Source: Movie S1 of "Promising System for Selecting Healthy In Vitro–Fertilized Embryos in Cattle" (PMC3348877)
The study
The authors culture in vitro-fertilized (IVF) bovine embryos one per well in a microwell dish, follow each by time-lapse imaging up to 168 h post-insemination, measure oxygen consumption at the blastocyst stage, and ask which features relate to embryo quality and to pregnancy after transfer.

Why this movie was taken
It illustrates how early division is followed in individual embryos, starting at the one-cell stage. Two panels, A and B, each show one IVF embryo in its own microwell; no difference in treatment between them is stated. The images are greyscale transmitted light, with no stain or fluorescent marker. In the general protocol, photographs were taken every 15 min with a 4x objective, at 38.5°C in 5% oxygen. No clock or scale bar is printed, and the paper does not say whether each movie frame is one 15-min step or when the clip starts. Each microwell is 287 µm in diameter by design, with 150 µm between wells.

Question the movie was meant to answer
How does each embryo divide from the one-cell stage, when, and into how many cells, and do the two embryos differ?

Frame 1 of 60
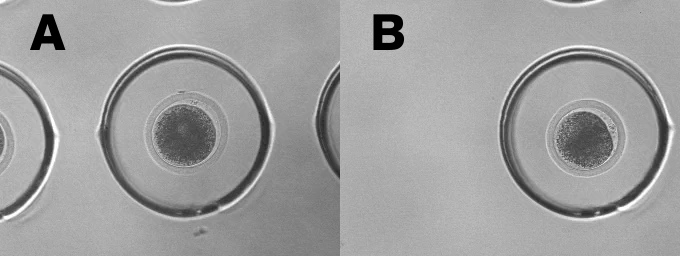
Each microwell holds one bovine zygote, a single fertilized cell inside its zona pellucida, the glycoprotein shell that will keep the daughter cells together. Scaled against the 287 µm well, the cell is roughly 100 µm across. Its cytoplasm is dark, as expected in cattle, where eggs are packed with light-scattering lipid droplets; in A the organelles look denser centrally, with a paler, granular cortex.

From other work, sperm entry completes meiosis, the two parental genomes form pronuclei and replicate their DNA, and the first mitosis follows about a day after insemination. Early cleavages split the cytoplasm without growth and run mainly on maternal RNA and protein, with major genome activation around the 8-cell stage. The movie therefore tests how well the egg's inherited machinery times the first division and partitions the cell, normally into two similar blastomeres.

Neither embryo has begun to cleave: both are undivided, with no furrow. A small pale area within A could be the pronuclear region, but lipid hides too much to be sure. A is round; B is flattened on one side, where the perivitelline space is wider and holds granular material. Similar, fainter material lies beside A. These could be polar bodies or fragments, so B's asymmetry does not yet indicate abnormality.

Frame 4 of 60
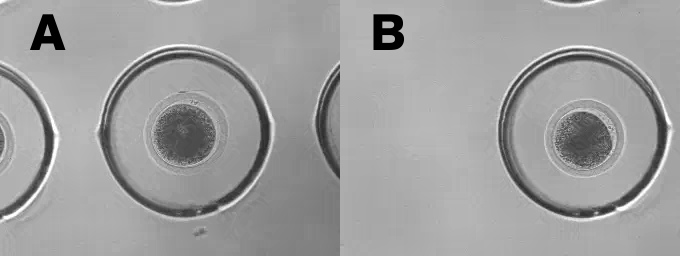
Both zygotes are still in the one-cell stage, before cytokinesis: neither elongates or indents, and each keeps its size and outline inside an unchanged zona. B's flattened side neither deepens nor rounds up over these frames. This argues against an early cleavage furrow, since a contractile actomyosin ring would be expected to keep drawing the membrane inward. The granular material in the space beside it also stays put, which fits polar bodies or old fragments better than cytoplasm being shed now.

The small pale area in A persists near the cell's centre. A lasting organelle-poor region fits pronuclei that have come together, but a spindle could also exclude organelles, so it does not tell us whether A has entered mitosis. B's dark central cytoplasm shifts slightly in texture, but image compression blurs that detail, so I would not read it as organelle movement. So far, the two embryos do not differ in division timing.

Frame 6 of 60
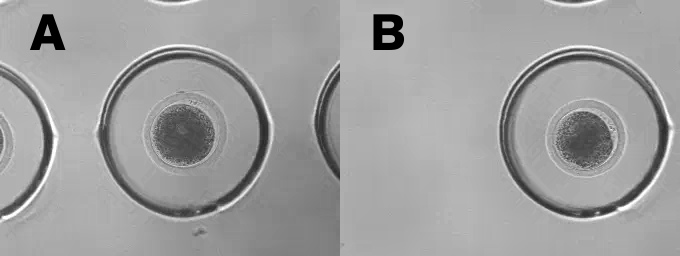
Both embryos are still single cells, with no sign of cytokinesis over this interval. Neither zygote elongates, indents or changes size, and the whole field moves slightly, wells included, so the small displacements are not the cells moving.

A's pale area is still there, in the same place about 10 µm off the cell's centre and with much the same contrast against the lipid-rich cytoplasm. Its persistence remains compatible with pronuclei lying together before the first mitosis, though lipid still hides any nuclear envelope. B keeps its flattened side and wide perivitelline space, with the granular material in the same place, so its asymmetry still looks like a standing feature of this zygote rather than a furrow. Any preparation for division, such as finishing DNA replication or activating the mitotic kinase CDK1, would be invisible here without a stain. The two embryos therefore remain matched in cleavage stage.

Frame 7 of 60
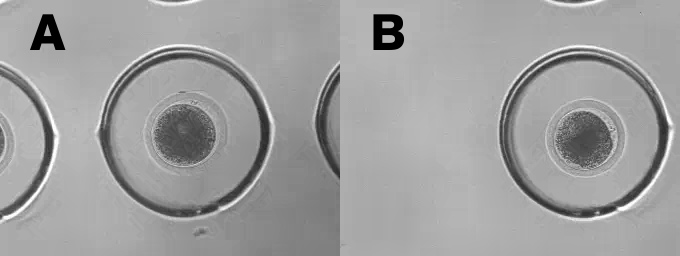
Both zygotes remain in the one-cell stage, and neither has started cytokinesis: each keeps its outline and size, with no elongation or furrow. The small displacement in A is shared by its well, so that is the field moving rather than the cell.

In A, the pale area persists at the same place and stays clearly brighter than the cytoplasm around it. A feature that neither fades nor moves over successive images behaves like a lasting organelle-poor region, such as a pair of apposed pronuclei with their envelopes still intact, although lipid hides any envelope and no stain identifies it. Nothing here suggests entry into mitosis. B keeps its wide perivitelline space and the granular material in it, and its dark centre and paler, granular periphery change no more than the image noise. The two embryos still match in cleavage stage.

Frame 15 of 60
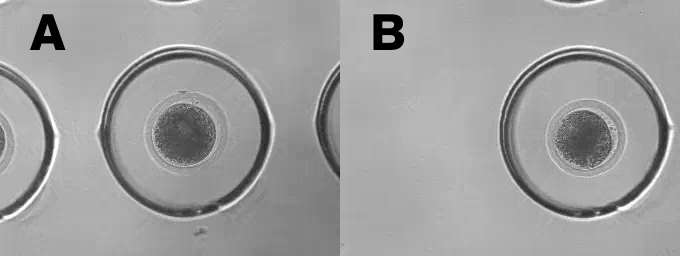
Both zygotes stay at the one-cell stage across this interval, with no elongation, furrow or change in size. In cytokinesis, the actomyosin ring would progressively indent the cell, so the quiet outlines place both embryos before that step. They do not show whether DNA replication, G2 or early mitosis is under way.

A's pale area is visible in every image of the interval and stays within a few micrometres of its earlier position, about 10 µm off the cell's centre, with its contrast only slightly lower. Its persistence fits apposed pronuclei, but does not prove it.

B's dark centre changes shape back and forth without a consistent direction, which compression could produce, so I would not infer organelle streaming. Its wide perivitelline space, about 13 µm at its broadest, and its granular material persist, with no sign of new fragments being shed. The embryos still do not differ in division timing.

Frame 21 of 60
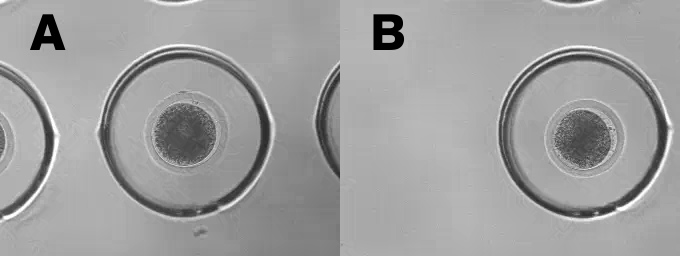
Both embryos remain undivided zygotes, still before cytokinesis. Neither cell elongates, indents or changes size, so no contractile ring is yet pulling the membrane inward in either one. B's wide perivitelline space and the small dark granule beside the cell stay in place, which further supports a standing asymmetry rather than a slow furrow or ongoing fragmentation.

A's faint pale centre persists without a consistent shift or growth, still compatible with apposed pronuclei. The dark centre of B again varies back and forth in texture, no more than compression would produce, so it gives no evidence of a spindle forming or of organelles redistributing.

The long quiet outline is what interphase would look like from outside, since DNA replication and G2 leave the cell's shape unchanged, but early mitosis could be equally hidden by the lipid. So far, A and B show no difference in the timing of first cleavage.

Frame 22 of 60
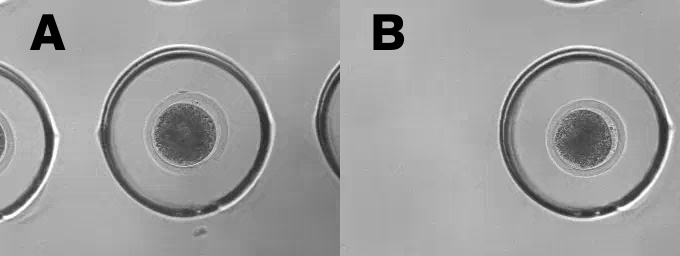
Both zygotes are still undivided and show no sign of cytokinesis: over this single step neither cell elongates, indents or changes size within its zona. In B, the zygote, its zona and the small granule in the perivitelline space keep the same positions relative to one another, so no cytoplasm has been visibly shed and the wide space beside the cell is unchanged.

A's small pale area lies where it did before, about 10 µm off the cell's centre, and is no clearer than one step earlier. Its contrast has fallen gradually since the start, to roughly two thirds, so whatever keeps organelles out of it is still there but may be deeper or better covered by lipid. That still fits apposed pronuclei and marks no cell-cycle step. B's dark centre has a slightly different outline, within compression noise. Whatever is advancing the cell cycle in either embryo remains hidden, and the two still match in cleavage stage.

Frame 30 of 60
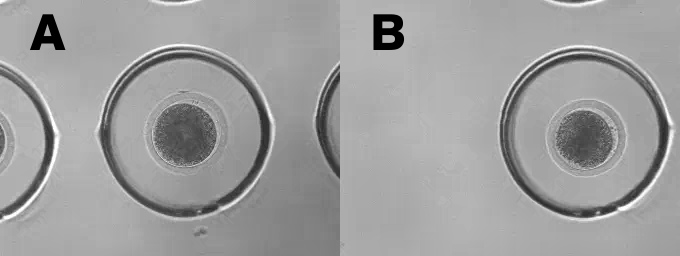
Both zygotes are still single cells halfway through the clip, with no cytokinesis in either: neither shows the elongation or inward fold that would mark a contractile ring. Every third frame from frame 5 onward repeats the one before it, so only 20 image steps have passed. At 15 min per image that would be about 5 h undivided, which fits the long first cell cycle known from other work.

The main change is inside A. From about frame 27 the pale area shifts from its off-centre place to within a few micrometres of the cell's middle, about 13 µm from where it began, and grows fainter. Probably this is the pronuclei being centred; in mouse zygotes dynein and a microtubule network carry pronuclei to the centre (PMC7864974). One part of the region fading before another could look similar.

Meanwhile both cells have slowly come to fill more of their zonas. A is about 2-3% wider than at the start and B about 2%, and B's one-sided perivitelline space has narrowed from about 13 to 10-11 µm. Swelling or a change in how the cell flattens could do this; the zonas do not change.

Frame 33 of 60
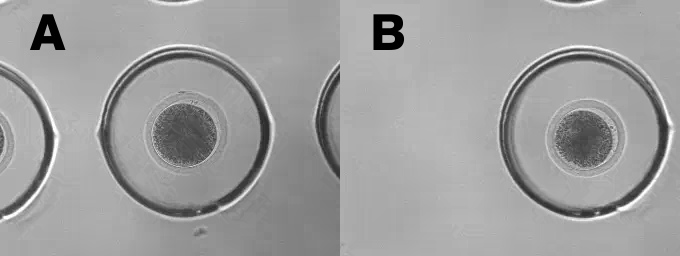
Both embryos are still single cells before cytokinesis: neither zygote elongates or indents inside its zona, so no contractile ring is visibly at work.

In A, the pale area stays near the middle of the cell and keeps fading, to well under half of its original contrast, while the cytoplasm around it becomes more even. That is what pronuclear envelope breakdown could look like, as organelles enter the space the pronuclei had occupied and a spindle assembles. The fading follows several steps of steady decline, so a single poor image does not explain it, but a feature sinking out of focus behind lipid could. Entry into mitosis is therefore a reasonable guess, not a finding. If it is right, the feature should stay lost and a furrow should follow.

B keeps its perivitelline space, now a little narrower, with the granule in place. Its dark centre varies in outline without the cell edge changing, giving no clear sign of organelle redistribution. The two embryos remain matched in cell number, and any difference in mitotic entry is unproven.

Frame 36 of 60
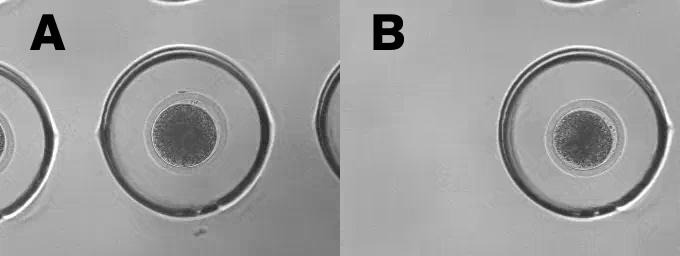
Both zygotes remain single cells, with no cytokinesis under way: neither elongates or indents, and each keeps its size and its place within its zona.

A's pale area has almost gone, leaving only a trace near the cell's middle, and the central cytoplasm is now the most even it has been. B's centre, recorded at the same compression, does not become smoother at the same time, so the change probably belongs to A rather than to the recording. This fits pronuclear envelope breakdown better than before, with organelles mixing into the space the pronuclei had held, but the cortex shows no response, so mitotic entry is still a guess. If A has entered mitosis, the spindle would be forming out of sight beneath the lipid, and a furrow should follow soon.

B's dark centre changes outline again without moving the cell edge, so I see no sign of a spindle or of directed organelle transport. Its granule stays in the perivitelline space, with no new fragments. The two embryos are still level in cell number.

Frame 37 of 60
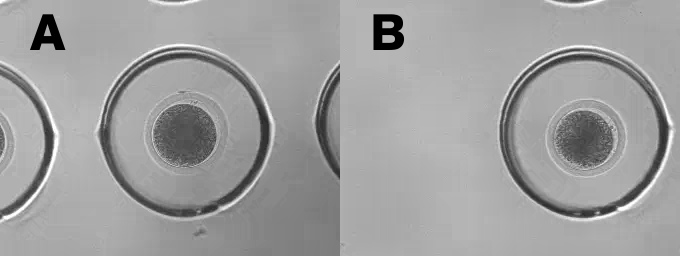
Both zygotes are still single cells, and neither has begun cytokinesis over this single step: each keeps its round-to-slightly-flattened outline and size, with no elongation or inward fold of the cortex. If a contractile ring is being set up in either cell, it is not yet moving the membrane.

A's centre stays evenly dark, with at most a trace of the pale area. That is still compatible with pronuclear envelope breakdown, but without a cortical response one more step adds little to the case for mitosis.

In B, the smooth dark central region takes on a different outline, yet the cell edge does not follow. It has varied as much between earlier images, so this is not evidence of organelles moving along microtubules. The granules stay beside the cell in the perivitelline space, with no new fragments. The embryos remain level at one cell each.

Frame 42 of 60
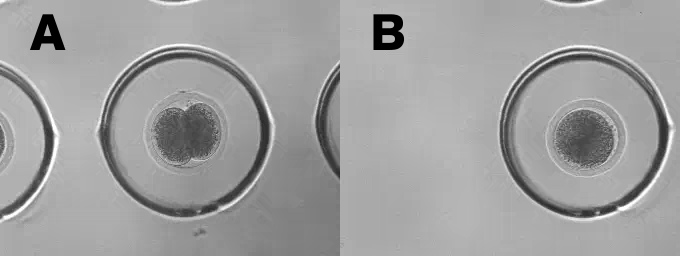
Embryo A has carried out its first cleavage, dividing directly into two blastomeres, while B is still one cell: their first difference in timing. A's outline shrinks slightly by frame 39, elongates with flattened sides at frame 40, and by frame 42 is notched on opposite sides. The shrinkage, about 3% in area, could be mitotic rounding; mouse zygotes also lose cross-section as they round up just before elongating (PMC8713988). Elongation probably reflects anaphase, as the spindle pushes the chromosome sets apart and the polar cortex relaxes. An actomyosin ring, positioned by the spindle midzone through RhoA in other animal cells, would then pull in the furrow. Round to notched takes two image steps, since frame 41 repeats frame 40: about 30 min at 15 min per image. The images cannot show whether a cytoplasmic bridge remains.

The blastomeres look similar in size within an unchanged zona, with no new fragments evident. The furrow opens beside the granular material, which may be polar bodies.

The furrow makes earlier envelope breakdown in A more plausible. If the pale area faded then, roughly an hour separates it from elongation, which fits live bovine zygotes still in metaphase about an hour after breakdown (PMC8563290). B neither elongates nor indents, so it is later, though not necessarily arrested.

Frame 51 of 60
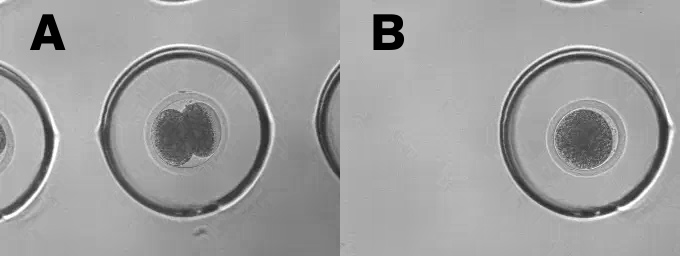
Embryo A has settled into the two-cell stage, and embryo B is still one cell, so their difference in timing has widened to six image steps since A's notching (1.5 h at 15 min per image). A's two blastomeres stay distinct, with no new furrow. The clefts between them deepen, mostly by frame 46-48, from about 5 to 12 µm, and the cells sit slightly offset inside the unchanged zona. Probably the cortex is rounding each cell up after cytokinesis as the contact settles; a small rotation of the pair could look similar. This is too early for compaction, which in cattle comes several divisions later. One blastomere now shows an outline about 20-30% larger in area than its partner, which could be unequal partition or one cell partly hidden behind the other. No clear new fragments appear. From other work, they would now be re-forming nuclei and replicating DNA, hidden here by lipid.

B neither elongates nor indents. It goes on filling its zona, the one-sided perivitelline space narrowing to about 8 µm by frames 45-48, then pulls back slightly by frame 51, when the space widens again. A small loss of outline could be the start of mitotic rounding, as A showed before it elongated, but one image is weak evidence. Slow cell-cycle progress and arrest would still look much the same.

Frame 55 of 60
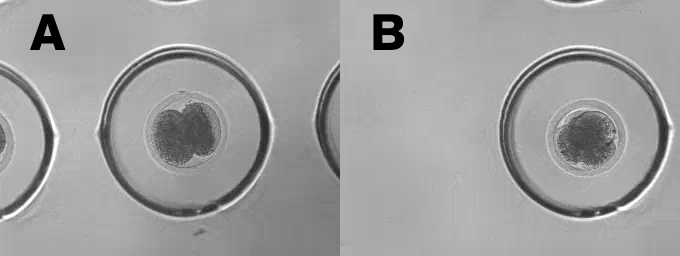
Embryo B has now cleaved, going from a single round cell at frame 51 to at least three lobes at frame 52, the next image, with no two-cell stage visible. This rules out arrest at one cell. One lobe about 85 µm across, roughly half the zygote's volume if round, bulges away from two smaller lobes. Deep clefts separate it from them, while the two smaller ones are parted at first only by a shallow notch of about 5 µm. By frames 54 and 55 the clefts persist, but the lobes flatten together and overlap, so a fourth could be hidden.

This looks like direct cleavage into three or more cells. A likely cause is more than one axis of chromosome separation, since each spindle midzone would specify a furrow. In bovine zygotes cleaving into three or four cells, most carried extra sperm genomes and all had genome-wide errors (PMC9528162), and widely separated parental spindles produced several furrows at once (PMC8563290). Neither condition is visible here. A half and two roughly quarter-sized lobes would also fit an ordinary division followed at once by a furrow in one daughter, or furrowing without proper nuclear division.

A stays at two blastomeres. The embryos therefore differ in pattern as well as timing, B dividing eight image steps after A began to elongate (2 h at 15 min per image).

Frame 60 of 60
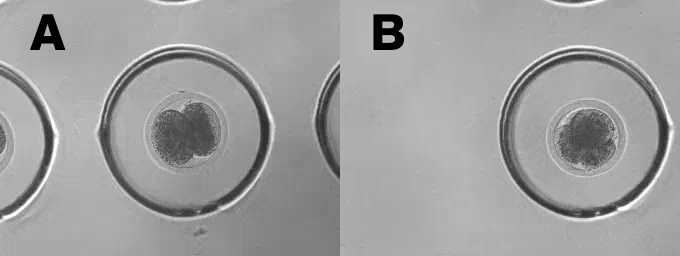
Embryo B keeps its partition into at least three lobes to the end of the clip. All three clefts stay in place, and the one beside the granular material deepens from about 9 to at least 12 µm, as the lobes round up against one another. Lasting clefts argue against brief cortical ruffling and favour completed, or at least stable, furrows, although membrane closure is not visible. The largest lobe is still the one that first bulged away, and overlap could hide a fourth. No further division or clear new fragments appear, so these frames do not separate a multipolar spindle from two very fast divisions or furrowing without proper nuclear division. Nuclear staining or chromosome counts would be needed.

Embryo A stays at two blastomeres with a steady boundary, as expected if both are in the next interphase; one outline remains roughly a quarter larger than the other, with partial overlap uncertain.

The two embryos thus differ: A cleaves from one cell to two around frames 40-42, and B from one to three or more around frame 52. In other bovine studies, embryos that cleave directly into three or more cells less often reach the blastocyst stage (PMC9604948), but this clip does not show either embryo's fate.

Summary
Each zygote divides its lipid-rich cytoplasm inside the zona without growing, a step known from other work to run mainly on maternal RNA and protein. Once chromosomes separate, the spindle normally tells an actomyosin ring where to cut. Chromosomes, spindle and ring are all unseen here.

Both embryos began as single cells and stayed so through frame 39. A elongated at frame 40 and was notched into two blastomeres by frame 42, which lasted to frame 60. B was still one cell at frame 51, then had at least three lobes at frame 52, whose clefts persisted to the end.

Every third frame from frame 5 on is an exact repeat, so the 60 frames hold 41 images, and a movie frame cannot be one 15-min step. If the distinct images are 15 min apart, which is not stated, the clip covers 10 h, A began dividing about 6.75 h in and B at most about 8.75 h in. Time since insemination is unknown.

Before dividing, both cells slowly came to fill more of their unchanged zonas. B's one-sided gap narrowed gradually from about 13 to 8 µm by frames 45-48.

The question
The movie answers partly. The embryos clearly differ in timing and pattern. A cleaves from one cell to two (frames 40-42) and remains at two through frame 60; one blastomere's outline is about 20-30% larger than the other, though overlap may contribute. B goes from one cell (frame 51) to at least three lobes (frame 52), with no two-cell stage captured, eight image steps after A began to elongate (2 h at 15 min per image). The lobes persist through frame 60.

B's exact cell number is unresolved, because overlap could hide a fourth blastomere, and membrane closure is not visible. A brief two-cell stage could have fallen between images. Absolute times are unavailable, and two embryos cannot show how common either pattern is or whether it predicts viability.

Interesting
1. B's multiple lobes appear within one image step, one of them holding roughly half the volume. A multipolar spindle or separate parental spindles, perhaps after entry of extra sperm, could explain them; in bovine zygotes dividing into three or four cells, most had extra paternal genomes (PMC9528162). Very fast successive divisions or furrowing without proper nuclear division could too. The multi-lobed outcome is fairly certain, the cause is not. Faster imaging with labelled chromosomes and microtubules, then single-blastomere sequencing, would separate these.

2. A's pale area was present without a break from the start. It shifted about 13 µm to the cell's middle around frames 27-30, then faded almost completely by frame 36, three image steps before elongation. Pronuclear centring followed by envelope breakdown would explain both. Confidence in the shift and fading is moderate, in the identity low, since lipid hides any envelope. A nuclear-envelope or DNA reporter, or lipid-cleared fixed zygotes, would test it.

3. Both zygotes widen slowly in outline (A about 7% in area by frame 36, B about 9% by frames 46-49), then shrink slightly just before dividing. Mouse zygotes show a similar rise and fall of 7-9% around mitosis (PMC8713988). Swelling, flattening followed by mitotic rounding, or rotation could do this. The widening is fairly certain, the final shrinkage less so, especially in B, where it rests on one image. Three-dimensional membrane imaging would tell volume from shape, and micropipette aspiration would measure cortical tension.

